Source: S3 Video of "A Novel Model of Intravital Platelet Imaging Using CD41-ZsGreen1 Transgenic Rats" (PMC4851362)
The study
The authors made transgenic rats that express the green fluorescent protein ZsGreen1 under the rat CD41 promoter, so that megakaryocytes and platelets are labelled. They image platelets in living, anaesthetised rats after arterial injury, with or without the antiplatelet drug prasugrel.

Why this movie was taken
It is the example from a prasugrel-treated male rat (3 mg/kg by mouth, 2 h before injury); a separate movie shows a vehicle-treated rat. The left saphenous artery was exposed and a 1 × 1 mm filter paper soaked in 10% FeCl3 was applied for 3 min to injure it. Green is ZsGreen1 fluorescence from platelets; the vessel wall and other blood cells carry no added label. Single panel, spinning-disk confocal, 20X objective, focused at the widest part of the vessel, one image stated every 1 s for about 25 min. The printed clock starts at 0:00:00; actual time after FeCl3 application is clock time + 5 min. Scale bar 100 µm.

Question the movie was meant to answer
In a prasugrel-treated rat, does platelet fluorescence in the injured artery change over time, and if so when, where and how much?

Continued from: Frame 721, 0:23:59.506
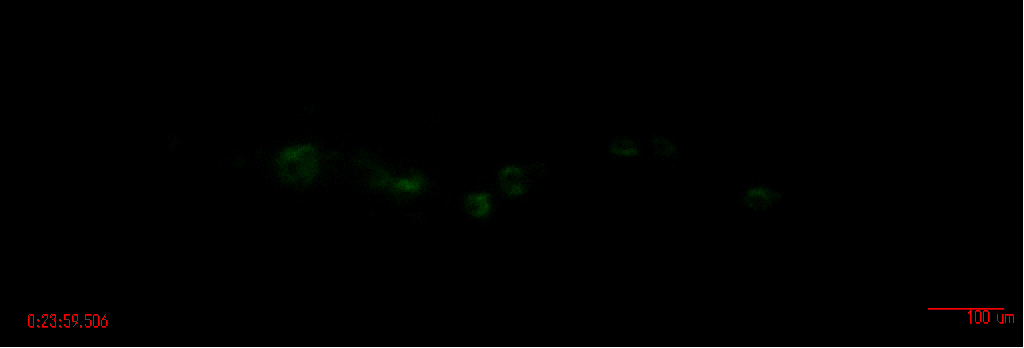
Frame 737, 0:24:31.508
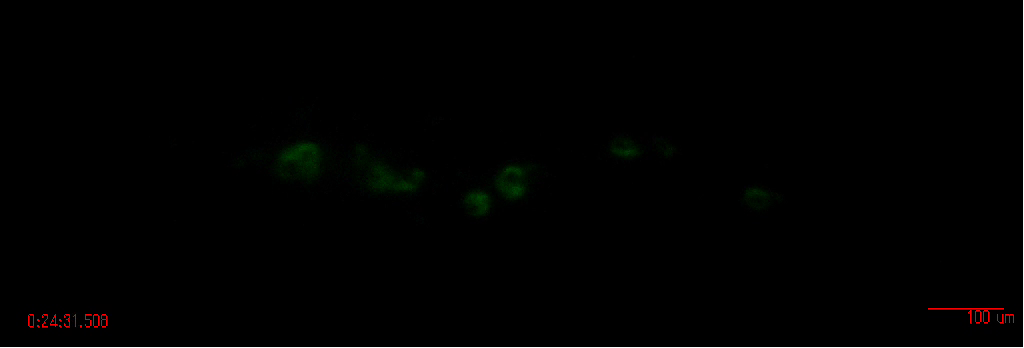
The joined deposits of the injured artery are spreading out rather than compacting, about 29.5 min after FeCl3 application. The recurrent cluster gradually loses its dense spot while ZsGreen1 rises in the gap toward the elongated neighbour, with almost no change in their combined signal. By 24:31 the two form one broad, more even band, with a small knob at its far end. The junction has now lasted this half minute, so some platelet–platelet bonding probably holds. A loosely bonded mass could be relaxing along the wall, or platelets could be captured in the gap as the dense spot sheds; tilt could look similar.

The shell roughly doubles its ZsGreen1 from the start of the interval and closes into a fuller ring, while the compact cluster beside it changes little, so transfer between them is not apparent. The large ring thickens until about 24:12 with its dark centre still open, then its platelets concentrate on one edge. The most distant cluster brightens to about 24:12, then fades back to a faint ring. The artery thus gains platelets overall, mainly on the shell. Local recruitment without consolidation still fits P2Y12 blockade, unproven here.

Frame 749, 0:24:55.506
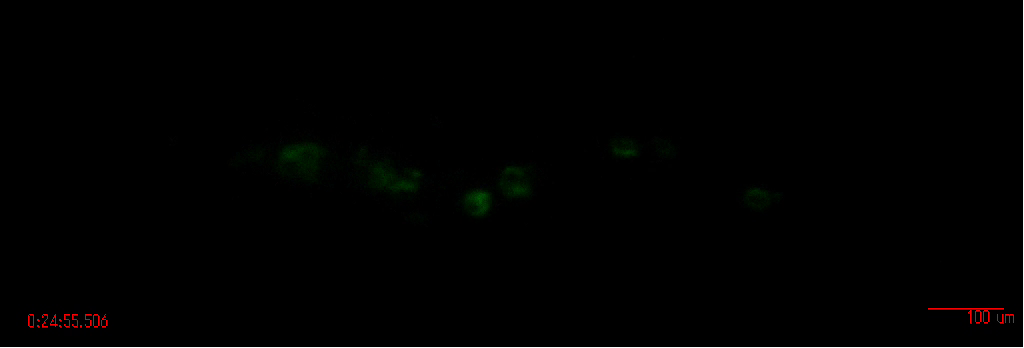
The injured artery ends this interval, about 30 min after FeCl3 application, still trading platelets between sites. The joined band gains slightly until about 24:45, then dims back by 24:55, most clearly at its ring-facing end, yet its denser part stays continuous. Its far knob fades by 24:39 and returns from about 24:51, so the bond between the two deposits holds for now while the edges rearrange.

The large ring loses about a quarter of its signal as its dense edge becomes more diffuse, and the shell thins and partly opens from about 24:43, undoing its recent closure. The compact cluster beside it gains steadily and shows a small dark centre, probably another unlabelled core, although uneven packing is possible. Shed platelets could be recaptured there, but none is seen crossing. The inner member of the distant pair rises and falls back, and the most distant cluster changes little.

Across the movie, platelets keep adhering at a few lasting footholds without visibly forming an occlusive thrombus. In the vehicle-treated rat, masses about half a millimetre long and nearly 200 µm wide remain at this time. Weak P2Y12-dependent growth and consolidation explain the contrast well, though one animal each, possible differences in injury or exposure, and shifting focus leave prasugrel's share unmeasured.

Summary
Damaged endothelium lets platelets adhere to the vessel wall; ADP acting through P2Y12 normally helps them recruit more platelets and hold αIIbβ3 bonds. Prasugrel's metabolite blocks P2Y12, so capture should outlast consolidation. At 0:00 the artery held only faint specks. Small clusters formed within minutes, and one diffuse patch peaked near 1:35 and was almost gone by 2:07. Platelets outlined a hollow ring from 4:15, and by 9:59 separate deposits lay along roughly 0.9 mm of vessel. They then turned over while total ZsGreen1 slowly rose: one site grew to about 25-30 µm by 16:27, packed densely by 16:35 and collapsed by 17:03, while the ring gained an outward lobe by 19:35 that later receded. Two neighbouring deposits touched briefly near 12:19, met at 19:59, parted and rejoined, forming a band by 24:55. Lasting footholds with unstable coats fit continued adhesion with weak platelet–platelet bonding, though loss from the focal plane could mimic some shedding. No continuous or visibly occlusive thrombus formed.

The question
Yes, platelet fluorescence changes. Summed over the field, it rises about sevenfold from the first 3 min to 6-10 min, then roughly doubles again by 19-22 min, with peaks near 6:45, 16:50 and 19:30-19:50; it levels off or slips slightly afterwards. Individual sites rise and fall over seconds to minutes at largely the same places (17:11, 20:03, 24:55). The vehicle-treated rat's movie differs greatly: large masses form within minutes, total signal peaks near 10:25 and then falls by about a third, and it stays about a hundred to several hundred times brighter on the displayed scale. That agrees with reports that P2Y12 blockade gives smaller thrombi that shed more emboli (PMC2853564). The fold difference is rough: matched exposure is not stated, one plane misses volume, the first 5 min after FeCl3 application are absent, and there is one animal per treatment.

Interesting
1. Several deposits are hollow (the ring from 4:15, the most distant cluster from 7:07, the shell from 13:31, the ring's lobe by 19:35). A small cluster in the vehicle-treated artery is hollow too, so prasugrel is not needed for this. Platelets may coat altered red cells or protein; the contents are unknown, and uneven packing is possible. Z-stacks with red-cell and fibrin labels would test this.

2. Sites refill after losing platelets: the recurrent cluster appears at 8:52 and vanishes just after 9:00, returns by 10:23, fades by 10:59 and keeps returning. A residual base of exposed collagen, fibrin or thrombin could remain. The vehicle's small cluster also waxes and wanes, so turnover itself is not specific to the drug; what differs is how little accumulates. Confidence is moderate, because focus drift could contribute. Fast z-stacks would separate focus from loss; fibrin labelling, thrombin inhibition and GPVI blockade would test the base.

3. The ring and spur sometimes change oppositely (9:35-9:59), but rise together at 12:07 and by 19:11. Platelets may slide within a tethered mass, or be captured and shed independently. Confidence in transfer is low. Photoconverting a few platelets on the rim would show whether they move to the spur.

